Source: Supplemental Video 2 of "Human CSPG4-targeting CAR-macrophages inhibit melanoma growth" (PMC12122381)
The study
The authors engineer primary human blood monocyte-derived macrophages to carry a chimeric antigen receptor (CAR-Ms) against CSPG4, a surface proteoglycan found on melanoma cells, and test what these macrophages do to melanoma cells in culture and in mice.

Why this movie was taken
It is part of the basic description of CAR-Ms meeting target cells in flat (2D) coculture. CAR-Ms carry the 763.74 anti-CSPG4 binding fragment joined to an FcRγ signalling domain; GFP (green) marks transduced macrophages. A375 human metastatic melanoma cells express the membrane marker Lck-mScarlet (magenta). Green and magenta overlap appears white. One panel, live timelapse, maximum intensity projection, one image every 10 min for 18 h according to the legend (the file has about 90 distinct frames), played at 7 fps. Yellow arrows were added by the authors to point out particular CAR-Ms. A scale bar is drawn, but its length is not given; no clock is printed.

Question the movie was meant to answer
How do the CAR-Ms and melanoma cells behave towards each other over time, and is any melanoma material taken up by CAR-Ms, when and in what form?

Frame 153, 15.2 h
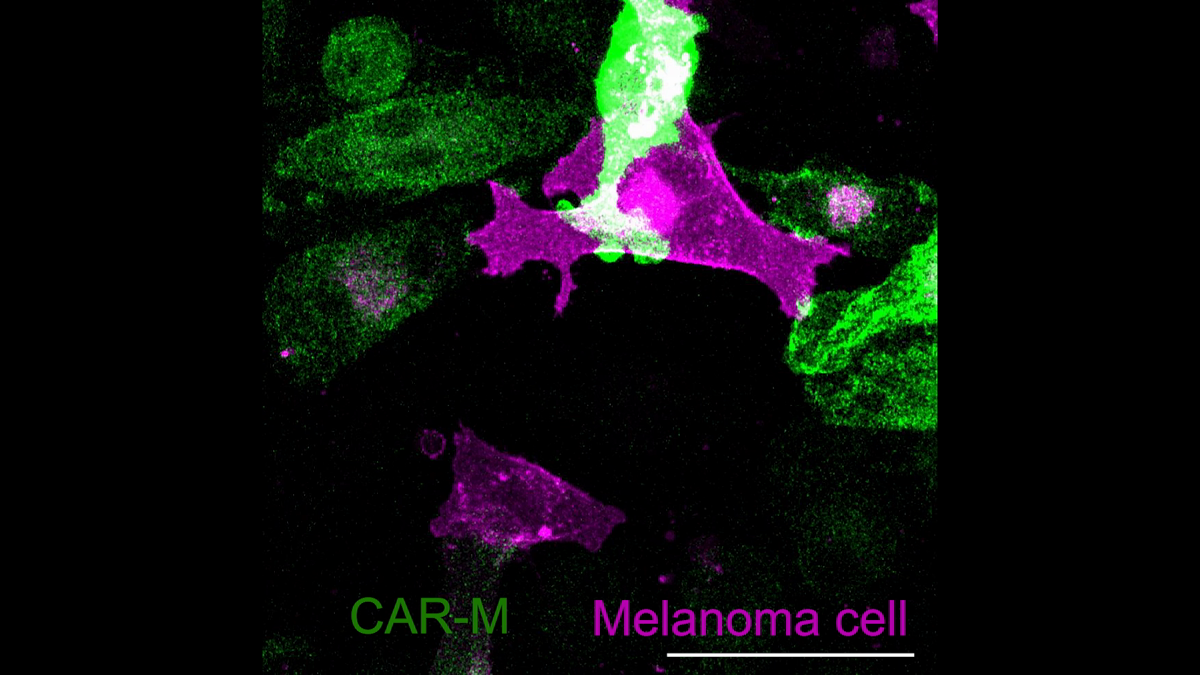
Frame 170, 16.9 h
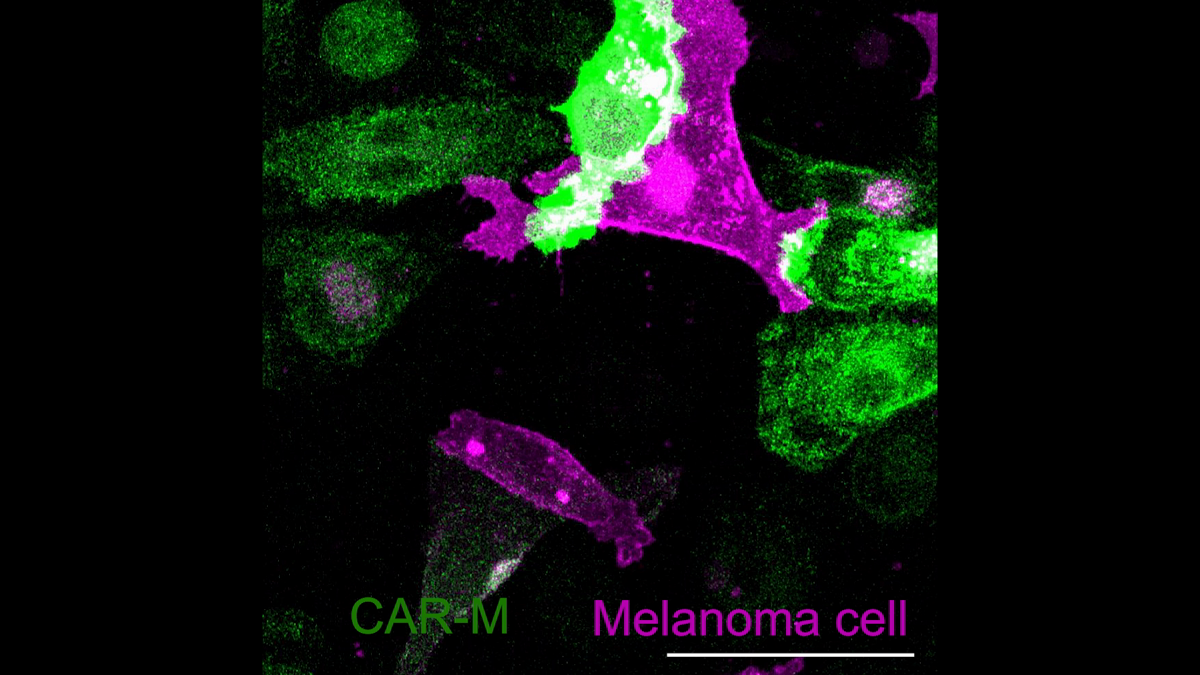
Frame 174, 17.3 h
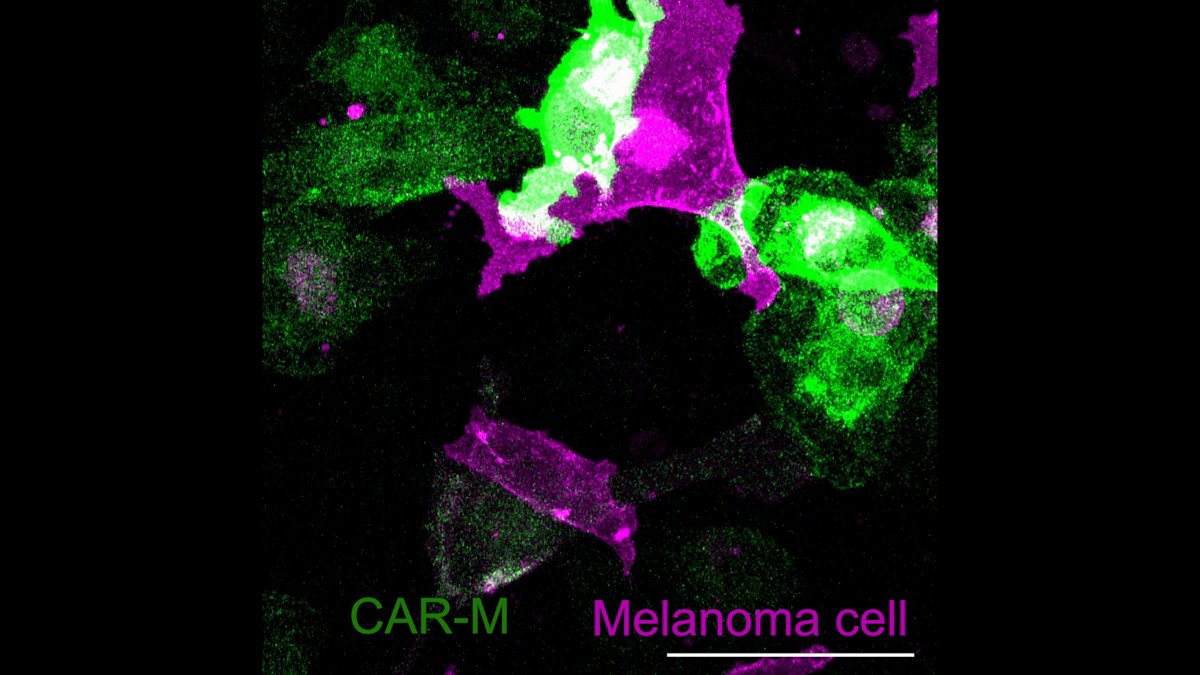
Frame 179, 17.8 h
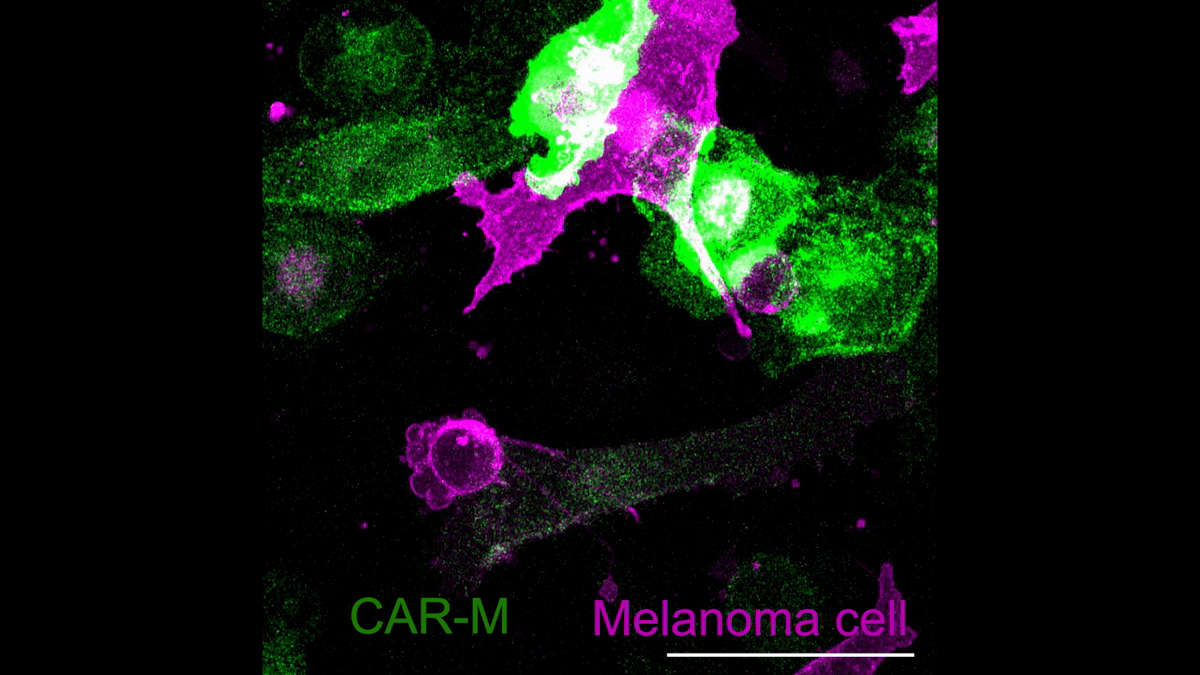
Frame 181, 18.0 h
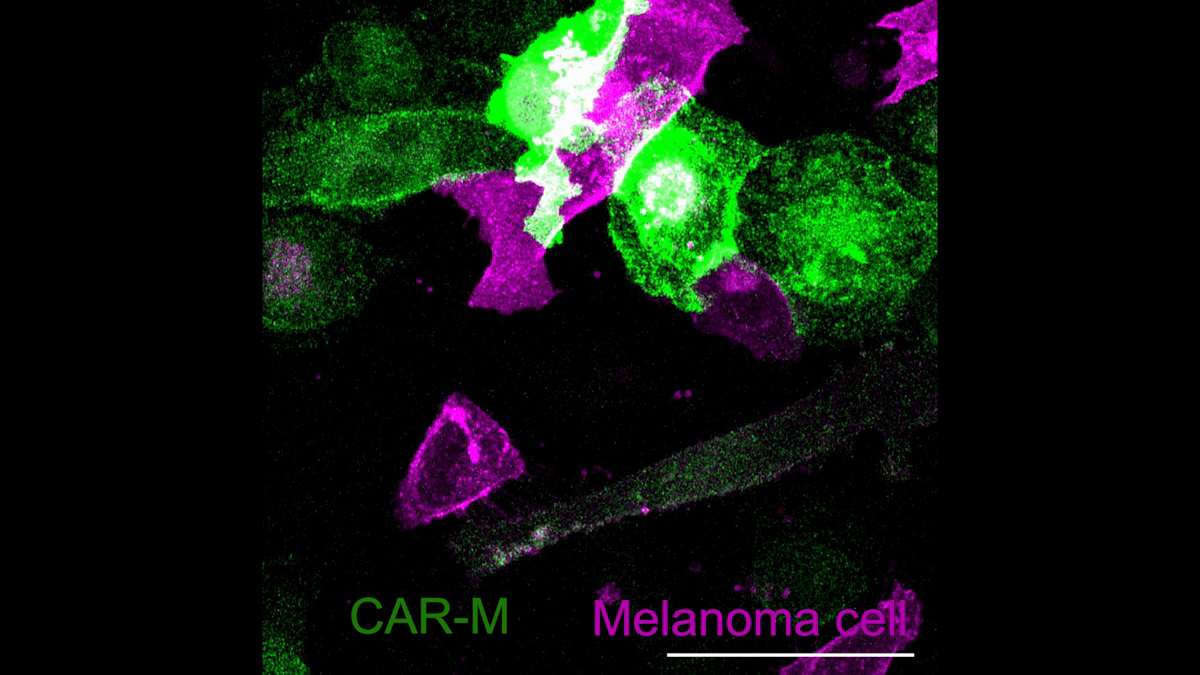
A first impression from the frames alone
A macrophage may pinch off a whole cell process, a much larger bite than the usual puncta. Seen: the CAR-M lies on both sides of the extension. The neck thins to a strand of GFP-mScarlet overlap with a bulbous end, then to a fine thread, and by 18.0 h it is gone, leaving a straight bright overlap rim on the target's body. A very faint ring-like body lies beside the bulb at 17.8 h. Inference: either the target retracted the process or the CAR-M severed it. If severed, this would be an intermediate between nibbling and whole-cell engulfment. It would also be a plausible way to damage a cell too flat to enclose.

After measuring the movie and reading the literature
Melanoma tail probably snaps back beside a macrophage
In one event, a long thin arm of a melanoma cell clasped by a macrophage vanished within one 10-minute interval and left a fine trailing fibre, as the same cell's tail had done earlier with no macrophage on it, so it probably pulled back rather than being bitten off, although the moment itself was not imaged.

The tests that would decide this cannot be run on this file: faster 3D imaging, a marker of cytoplasmic continuity, and a signalling-dead CAR. The reading below is therefore inference from one event.

Near the end of the movie a bright CAR-macrophage lies on both sides of an arm of the large melanoma cell. Over frames 176, 177 and 179 the arm lengthens from about 114 to 159 px and thins from 14 to 11 px, roughly 32 by 2.2 um at the end if the bar is 50 um. By frame 180 it is gone. Two details of the first report change: the faint ring is a separate body that drifts in beforehand, and the true thread is seen after the arm has gone.

Ordinary tail retraction fits best. A faint fibre remains on the arm's old path, as migrating cells are known to leave. Macrophage core and target both shift by about 32 px in that interval. The same cell had earlier lost a comparable tail with no macrophage on it, in one interval, leaving similar fibres (1 of 1); its far end was outside the field. A second, shorter arm straddled by another macrophage vanished without leaving resolvable red in that macrophage (1 of 1), though there no fibre was seen.

The counts are small and not all in favour. Of three clear losses, two happened with a macrophage straddling the arm, so a role for the macrophage in triggering retraction is untested.

The missing material was not found as a piece. The arm carried 346,636 units of red; small red objects at frame 180 total 7,656, and a pasted arm was detected down to quarter brightness. But the paste was made away from the cargo pile, and a projection could hide material over it. The pile's own change is mask-dependent: from 179 to 181 it is +14% by threshold, +9% in a large fixed disc and nil in a small one; by another mask it had risen 47,000 between 177 and 180. Non-feeding piles also vary by several per cent. So nibbling of tail or fibre remains possible, and severing is unlikely (about 8%) but not excluded.

The source text passages, Figs 1 and 3 and the legends do not describe this event. The stills of this movie, Suppl. Fig. 3b, could not be opened. The other three movies cannot test it. Larger bites and removal of whole lobes are published in other systems. I score it low: most likely a known kind of retraction.

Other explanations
1. CAR-M severed and swallowed the whole process (about 8%). For: clasp on both sides, thinning, loss, pile rise by two of the masks. Against: no free or internal piece of the required size at 180; pile rise at 180 is -17k to +47k depending on mask and reference frame, against 347k lost; fibre along the old path; similar loss without a CAR-M, 1 of 1. Not excluded.
2. Retraction plus nibbling of tail membrane or leftover fibre (about 25%, nested inside the 80%). For: late pile rise in 3 of 4 measures, small spots near the fibre's track at 181. Against: r=24 disc shows no net gain; origin not traced; last frame only.
3. CAR-M pull or contact triggered the retraction (about 25%, nested). For: CAR-M and target shift together; 2 of 3 clear losses were straddled. Against: the 1 CAR-M-free tail behaved alike; counts far too small.
4. Process moved out of the imaged depth or was masked (about 7%). Against: maximum projection, and neighbouring cell and ring remain visible at 180. For: z range not stated.
5. Display or splice artefact (about 5%). Against: other cells continue, drift small. For: the 179->180 step has the largest drift of the stretch, 3.9 px.

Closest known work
Nearest opened: PMC11473597 (passages), migrasome review. Same: retraction fibres extend from the rear of migrating cells, and migrasomes on them can be engulfed by neighbours. Left as new: only that a CAR-M was clasping the tail, n=1, with no shown effect.
PMC6863396 (not opened, abstract): rear retraction; different cells, 3D matrix.
PMC6008046 (passages): CAR-P macrophages take bites >1 um of Raji cells, whole-cell eating infrequent; no process.
PMC12716991 (passages): bites of about 1 um set by target cortical tension.
PMC13079925 (passages): hyperactive Rac gives larger, lethal bites in Drosophila.
PMC9536838 (passages): whole lobes of C. elegans germ cells cannibalised, the nearest to removal of a whole process.
PMC8079151 (not opened, abstract): glia engulf neuron endings.

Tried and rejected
Detached piece: none of the required size at 179-181; paste-in recovery done off the pile only. Ring derived from the bulb: rejected, it predates contact. Drift: too small. Movie-wide loss count: 67 process-frames scored, 11 automatic flags. Of 8 flags shown as pairs, 23->24, 69->70, 100->101, 111->113, 171->173 and 176->177 are sideways shifts of a persisting process or cell, leaving 113->114 and 137->139, plus 179->180; two flags at 177->179 belong to the lower cell rounding up. This is too few for a rate comparison. Red mass balance of the target: unreliable (leaves field, merged mask, projection). Pile at 173 (850,481) and object at 174 come from imperfect masks and were not used. Pile gain as evidence for swallowing: mask-dependent, unresolved.

